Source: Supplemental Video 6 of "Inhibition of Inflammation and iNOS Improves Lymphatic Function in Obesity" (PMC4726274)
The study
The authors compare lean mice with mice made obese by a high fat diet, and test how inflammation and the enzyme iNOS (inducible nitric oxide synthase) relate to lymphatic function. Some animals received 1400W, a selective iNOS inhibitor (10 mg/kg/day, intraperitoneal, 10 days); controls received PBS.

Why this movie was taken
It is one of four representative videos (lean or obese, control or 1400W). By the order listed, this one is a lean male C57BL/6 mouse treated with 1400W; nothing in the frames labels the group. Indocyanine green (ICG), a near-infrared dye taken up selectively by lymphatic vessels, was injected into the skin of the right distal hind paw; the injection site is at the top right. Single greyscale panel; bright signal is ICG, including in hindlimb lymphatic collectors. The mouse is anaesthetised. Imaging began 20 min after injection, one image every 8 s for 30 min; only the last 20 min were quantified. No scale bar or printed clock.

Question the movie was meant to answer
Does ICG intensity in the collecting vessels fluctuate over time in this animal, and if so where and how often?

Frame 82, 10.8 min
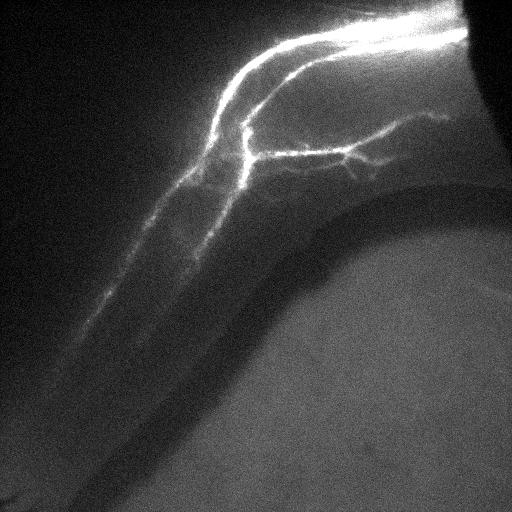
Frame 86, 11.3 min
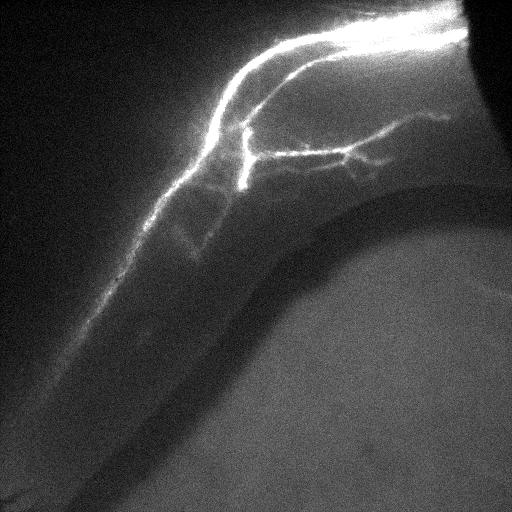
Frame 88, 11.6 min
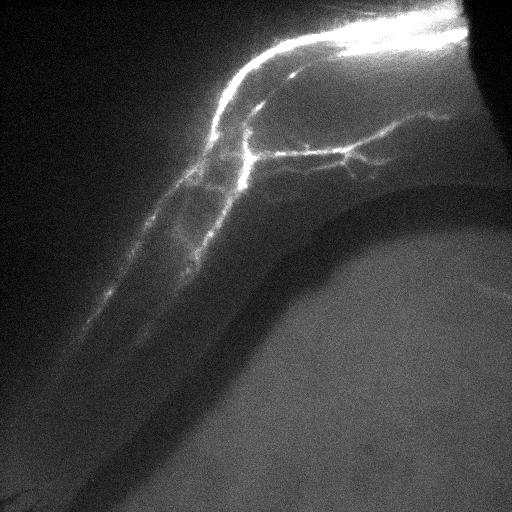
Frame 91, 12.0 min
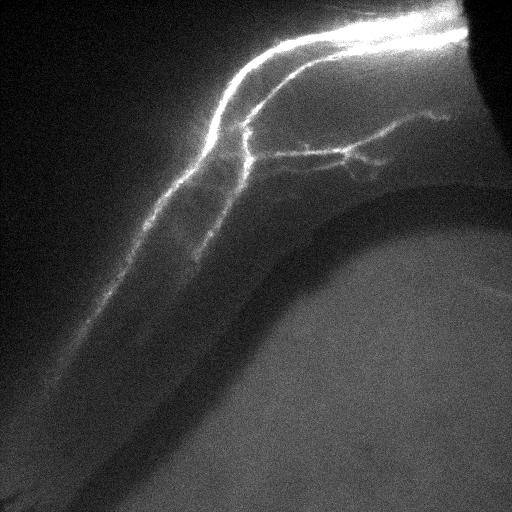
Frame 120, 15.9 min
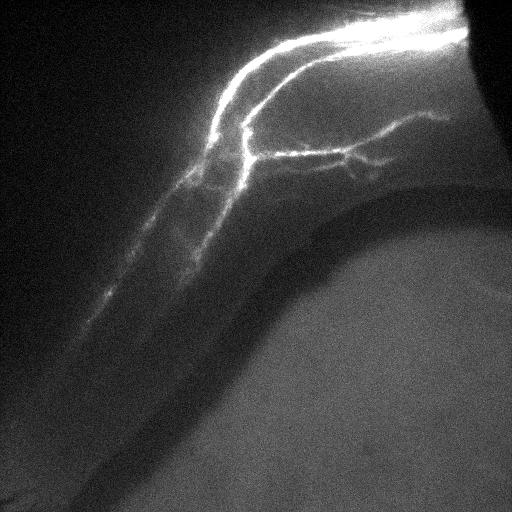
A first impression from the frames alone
The two collectors beat one-for-one for about ten minutes, which suggests loose coupling rather than free drift. Seen in the frames and listed in the notes: from 8.3 to 18.3 min each vessel empties 12 times. Main collector: 8.4, 8.9, 9.7, 10.8, 11.6, 12.4, 13.1, 14.1, 15.1, 15.9, 16.8, 17.7. Second collector: 8.3, 8.9, 9.7, 10.5, 11.3, 12.3, 13.1, 13.9, 15.2, 16.3, 17.2, 18.3. The offset stays within about 0.3 min up to 15.2 and then widens in one direction, just before the main collector's two-minute pause, while the second collector keeps beating. Cycle length varies in this period, so matched counts and bounded offsets are not what the notes' independent pacing most simply predicts. Inference: the vessels may be weakly coupled through the links between them, through shared proximal pressure, or by a common neural or anaesthetic drive, and later uncouple. Similar rates alone could produce this by chance, and sampling is only one image per 8 s.

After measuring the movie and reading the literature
Two lymph vessels' matched beats look like chance
Two neighbouring lymph vessels in one mouse leg beat about twelve times each over the same ten minutes, but independent vessels with similar rates would often do the same; what the movie shows more firmly is that dye brightens in the second vessel when the main one empties.

The reader proposed that two collecting lymphatics in one mouse hindlimb beat one-for-one from 8.3 to 18.3 minutes because they are loosely coupled, then uncouple. The decisive test, faster imaging with a link blocked, cannot be run here, and the surrogate test the reader asked for came out against the claim.

The beats are real. Traces along each vessel show sharp falls and refilling, with no repeated frames and negligible drift. Automatic detection finds 12 main beats and 11 clear second-collector beats. The twelfth, at frame 74, is a fall in the far half only, so 12:12 rests on a judgement.

Within the window the second vessel shows no preferred phase of the main cycle (R 0.27; surrogates 0.25-0.36) and its beats are no nearer to main beats than surrogates. Independent noisy pacemakers give 12 beats in a third of runs and equally bounded offsets in a fifth. The offset creeps from two frames early to three late. Before the window counts are 11 against 7; afterwards 2 of 7 beats lie close.

Some results lean towards coupling. The whole-movie longest-run test gives p 0.04 by shifting and 0.08-0.12 when the shared slowing is kept, and early beats are closer than chance with the strict list but not the liberal one. Simulated coupling with 8 s of jitter would give R about 0.6; with 16 s or more it would be invisible.

A firmer result emerged. In 11 of 11 isolated main beats the second collector brightened at once, 13 units against about 0 in shifted time, while bare tissue beside it did not. The reverse effect is weaker and inconsistent. With the same control this repeats in 2 of 4 other movies: 29 of 32 beats in Video 8 and, weakly, 25 of 38 in Video 2, but not in Videos 5 or 1. That a contracting collector diverts lymph into linked vessels is inference. It offers a route for coupling, but nothing shows it sets beat times.

The paper counts peaks in a region of interest and shows one trace per panel; I found no two-vessel comparison. Similar steady rates in parallel collectors are known in the rat tail, entrainment to flow ex vivo and synchronisation in models.

Verdict: near-equal counts confirmed in one vessel pair; coupling not supported; chance agreement of similar rates most likely (about 70%).

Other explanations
1. Weak timing coupling through linked filling. For: when the main collector emptied with no nearby second-vessel beat, the second brightened at once in 11 of 11 cases (mean 13.0, shifted null 0.1), and in 24 of 28 beats overall; bare tissue beside it did not (5 of 11, p 0.16). Downstream half: 10 of 11, 4.5 vs 1.5, p 0.001. Reverse direction is inconsistent: main B rose in 10 of 10, p 0.009; main A in 7 of 10, p 0.05; a stricter version with only 3 usable beats found no rise (median -3.8 vs 2.0, p 0.23). Against: brightening shows dye or fluid routing, not control of beat times; no lag of the cross-correlogram leaves its surrogate band. About 15%.
2. Common neural, anaesthetic or positioning drive. For: both vessels are faster early and slower late (0.75 and 0.80 per min in the last 20 min), and the paper says positioning augments early contractions. Against: this matches rate, not phase. About 10% for beat timing; plausible for the shared slowing.
3. Measurement limits. A main beat brightens the second vessel and can hide its fall (frames 68, 74), and 8 s sampling blurs order. This makes pairing uncertain but does not create the beats. About 5% as the sole cause.
4. Drift or repeated frames: excluded.

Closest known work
Nearest: PMC3744037 (opened, passages): two parallel collectors in the rat tail traced together, with no significant steady-state difference in packet frequency. Same: similar rates in parallel vessels. Differs: no phase or pairing test in the passages read.
PMC5147819 (opened, passages): model in which contractions synchronise to weak periodic stimuli or stretch by arriving lymph; the reader's mechanism, in theory.
PMC6456495 (opened, passages): isolated rat thoracic ducts entrain to imposed oscillating flow; ex vivo.
PMC4742072 (opened, passages): branched network model; cites coordination of adjacent lymphangions >80% of the time along vessels. Series and branches, not parallel collectors.
PMC5935665 (opened, passages): mouse hindlimb has several collecting systems with connections; no beat timing.
PMC12714131 (opened, passages): pressures in popliteal afferents; nothing on paired timing found.
Left as new: nothing for coupling, which is not supported. Beat-locked brightening of a neighbour was not found in the passages read, but is expected from connected vessels.

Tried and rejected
Phase locking, nearest-beat distance, coincidence within 1 or 2 frames, longest run, four surrogate types, three beat lists; pinned shuffle, bootstrap free-run, cross-correlogram; independent-oscillator simulation and coupled-oscillator power check. Same-vessel pairs were found easily by correlation (0.60 and 0.81, p about 0); main vs second A -0.21 at lag 0 (p 0.03), second B not significant (p 0.20), window -0.29 (p 0.12). The negative sign fits one brightening as the other empties. Early-window proximity not adopted: it depends on the beat list and was one of several windows. My earlier statement that brightening repeats in 3 of 3 mapped movies was too strong; the controlled test supports 2 of 4. Peak-frequency readouts in a check are noisy and unused. Not run: pairing tests in other movies; link blocking; faster imaging.

